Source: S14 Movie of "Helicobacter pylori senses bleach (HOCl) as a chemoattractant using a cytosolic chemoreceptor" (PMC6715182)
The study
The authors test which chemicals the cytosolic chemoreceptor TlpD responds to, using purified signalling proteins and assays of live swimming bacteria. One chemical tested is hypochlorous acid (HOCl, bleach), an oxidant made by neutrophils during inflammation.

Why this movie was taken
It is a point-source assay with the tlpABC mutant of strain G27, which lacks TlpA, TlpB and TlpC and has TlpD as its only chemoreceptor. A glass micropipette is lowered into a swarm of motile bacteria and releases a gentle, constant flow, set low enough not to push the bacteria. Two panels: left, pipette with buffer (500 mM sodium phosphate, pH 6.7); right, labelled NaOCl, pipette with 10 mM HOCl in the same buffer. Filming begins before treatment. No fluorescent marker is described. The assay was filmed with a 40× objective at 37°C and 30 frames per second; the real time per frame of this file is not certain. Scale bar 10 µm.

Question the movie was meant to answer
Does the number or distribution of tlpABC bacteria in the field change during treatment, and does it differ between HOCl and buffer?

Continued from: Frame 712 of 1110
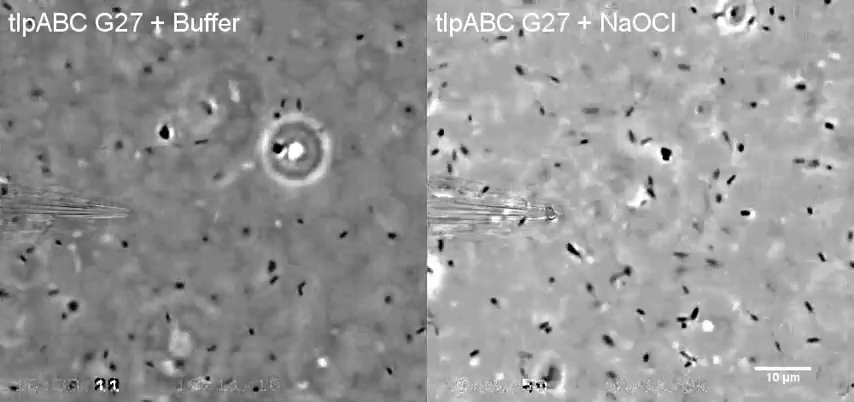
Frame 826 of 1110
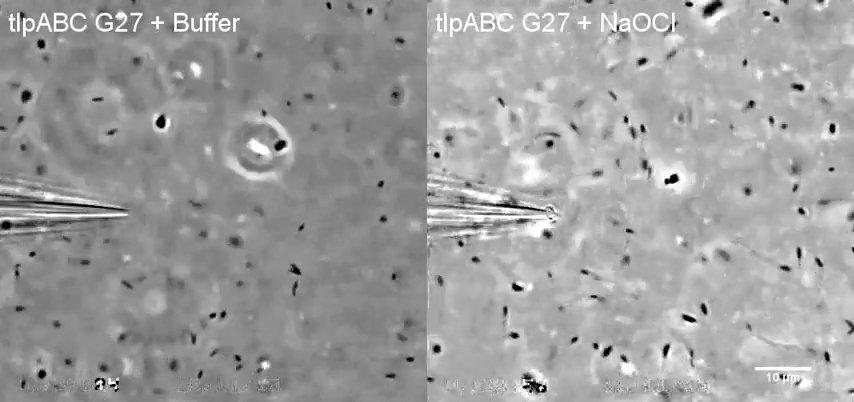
TlpD-only cells now repeatedly touch or nearly touch the HOCl outlet and swim off again, the most consistent contrast with buffer so far. An unusually long rod closes from about 8 µm to the tip in roughly half a second and is gone from it soon afterwards. About a second later a long rod, perhaps the same cell, emerges from the tip and swims about 8 µm away in under a second. Other rods pass close beside the shaft between these visits, whereas no comparably close visitor is seen at the buffer tip. Contacts last only a fraction of a second, so the cells are neither trapped nor paralysed at the source, and the visits further weaken strong repulsion.

The HOCl field as a whole also gains cells, now about 76 sharp rods, while buffer stays near 59. This fits attraction, probably with TlpD lowering CheA activity so that inward runs reverse less. Both pipettes sharpen, which may reveal some cells at their depth, but the buffer field does not gain rods when its pipette sharpens.

Drift persists: two out-of-focus particles slide about 15–17 µm toward the pipette, one passing the outlet, so outflow is not visibly pushing it away. By the end only about two rods lie within 10 µm of the HOCl tip, against none clearly in buffer; about four seconds passed.

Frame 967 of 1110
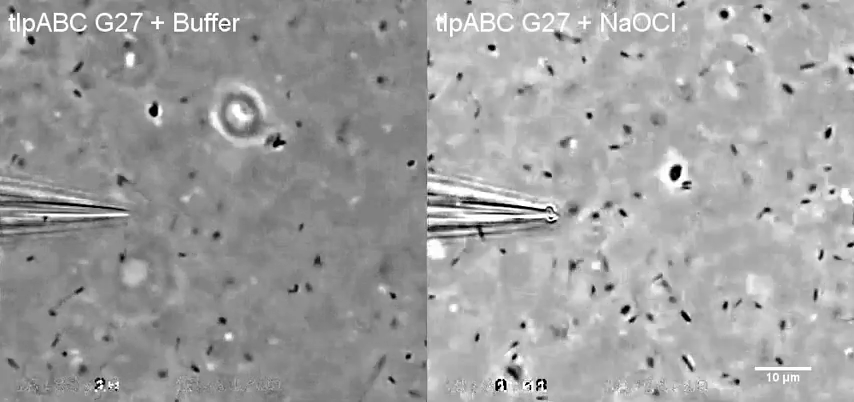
TlpD-only cells now show the strongest enrichment yet at the HOCl outlet, though it still fluctuates. Single rods appear about 3–5 µm from the tip in successive views, one angled with its end almost touching. The water directly ahead then empties while two rods lie beside the shaft, before about three rods lie within 10 µm ahead of the tip and one or two more just beyond, with others to its sides. The buffer tip keeps only one or two. Changing positions suggest continual replacement rather than sticking or paralysis.

This fits attraction, probably with TlpD lowering CheA activity so that runs up the gradient reverse less; strong repulsion is now hard to sustain. It remains modest evidence: the HOCl field is denser overall, and such groups have dispersed before. Both pipettes stay sharp, so refocusing is a weaker explanation than last time. Drift persists, carrying particles about 4–7 µm in places, but the clump ahead of the HOCl tip moves only about 1 µm, so drift alone poorly explains the rods' rearrangement.

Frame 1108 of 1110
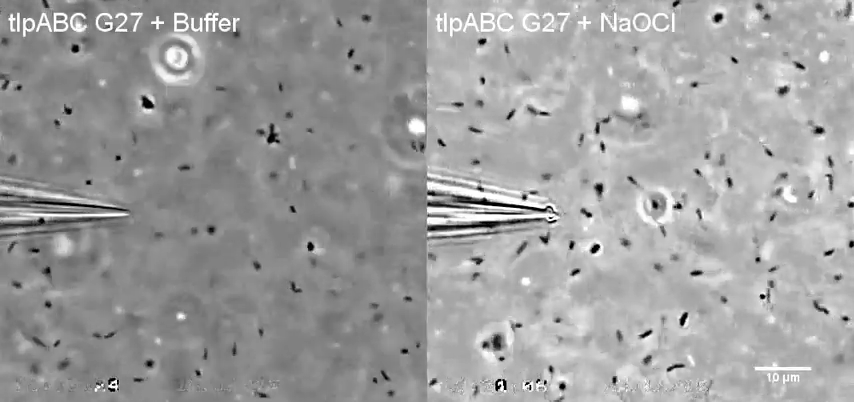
TlpD-only cells end the movie more numerous both around the HOCl outlet and across its field, and the enrichment lasts. Rods repeatedly occupy the water beside the shaft and just ahead of the tip, and over the last few views about five to seven lie within 10 µm, against one or two in buffer. Across the whole field about 82 sharp rods are now visible, against about 53 in buffer. Much of the excess is active: about 24 trackable rods in the HOCl field move faster than 8 µm/s, against about seven in buffer. Positions near the tip keep changing, so these cells are swimming in and out rather than dying or sticking there.

This fits attraction, probably through TlpD lowering CheA activity so that runs up the gradient reverse less. The density close to the tip is only modestly above the field average, so HOCl appears to draw cells into a broad, exchanging cloud rather than pack them at the outlet. Strong repulsion and rapid paralysis are hard to sustain.

The evidence has limits. The clump ahead of the HOCl tip drifts about 6–7 µm, ending nearer the outlet, while in-focus buffer clumps shift only about 2 µm, and a haloed spot near the tip may be a particle. This is one recording per condition, and the HOCl cells have been exposed about 13 s longer.

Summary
*H. pylori* swims with polar flagella and steers by changing how often it reverses. From other work, receptors set CheA activity, CheY-P promotes reversals, and an attractant lowers reversal rate [PMC7834020]. In tlpABC cells, only cytosolic TlpD provides input; HOCl is reported to oxidise its zinc-binding cysteine, which may inhibit CheA [PMC8262984].

Before treatment (frames 1–148, about 5 s), single rods were dispersed, with about 50 in sharp focus in each field and no shared heading. Both pipettes were present by frame 151, after a short skip. At frame 211 the HOCl recording jumps by about 13 s while buffer runs on, so HOCl cells were exposed for about 45 s by the end and buffer cells for about 32 s. After that jump, sharp rods in the HOCl field rose from the low 60s to about 82, while buffer stayed near 50–60. An early excess at the HOCl tip faded by frame 493; individual rods then ran inward at about 30 µm/s (frames 703–712), touched the tip briefly and left (frames 712–826), and from about frame 900 a loose, exchanging group persisted there.

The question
Yes: number and distribution both change, and differ from buffer. Field-wide counts rose by about a third in HOCl between frames 211–300 and 1001–1110, with no lasting rise in buffer. The gain was mainly swimmers: trackable rods faster than 8 µm/s went from about 10 before treatment to 24, against 6 and 7 in buffer, while slow rods changed little. Within 10 µm of the tip, about six rods lay near HOCl and one near buffer at the end; even spread at the final HOCl density would give about four, so attraction fills a broad zone.

After frame 211, rods in the HOCl field reversed about 1.0 times per second when heading toward the tip and 1.8 when heading away. Buffer showed no clear difference (about 1.3 and 1.5). This approximate tracking fits TlpD lowering CheA activity up the gradient, but CheA was not measured.

In companion recordings, wild type gained more (about 70 to 130), whereas cheA cells stayed near 108 and tlpD cells below 35 with HOCl. Limits are one recording per condition, focus changes, drift and unequal exposure; one tlpD buffer field also rose, from about 27 to 46.

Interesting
1. Rods touched the HOCl outlet for a fraction of a second and swam on. The cells may tolerate or detoxify the oxidant; *H. pylori* vesicles carrying catalase neutralise NaClO in other work [PMC6137165]. I am confident motility persists, but not why. Measure local HOCl with a probe, then track speed and later viability, including in catalase mutants.

2. Enrichment stayed broad rather than packed at the tip. This could mean a small reversal bias, a shallow gradient, or a preferred HOCl level away from the outlet. TlpD also mediates attraction to higher pH [PMC5245789], so an alkaline shift that escapes the buffer is another possibility. Confidence is good for the pattern and low for the cause. Vary HOCl dose and buffer strength, and repeat the reversal measurement against distance.

3. Some rods barely moved while neighbours swam, and their number stayed nearly constant as swimmers accumulated. They may be attached, or be a non-motile subpopulation unable to show a TlpD response. I am fairly sure they differ from swimmers, but not which explanation holds. Compare coated and uncoated glass and label flagella.

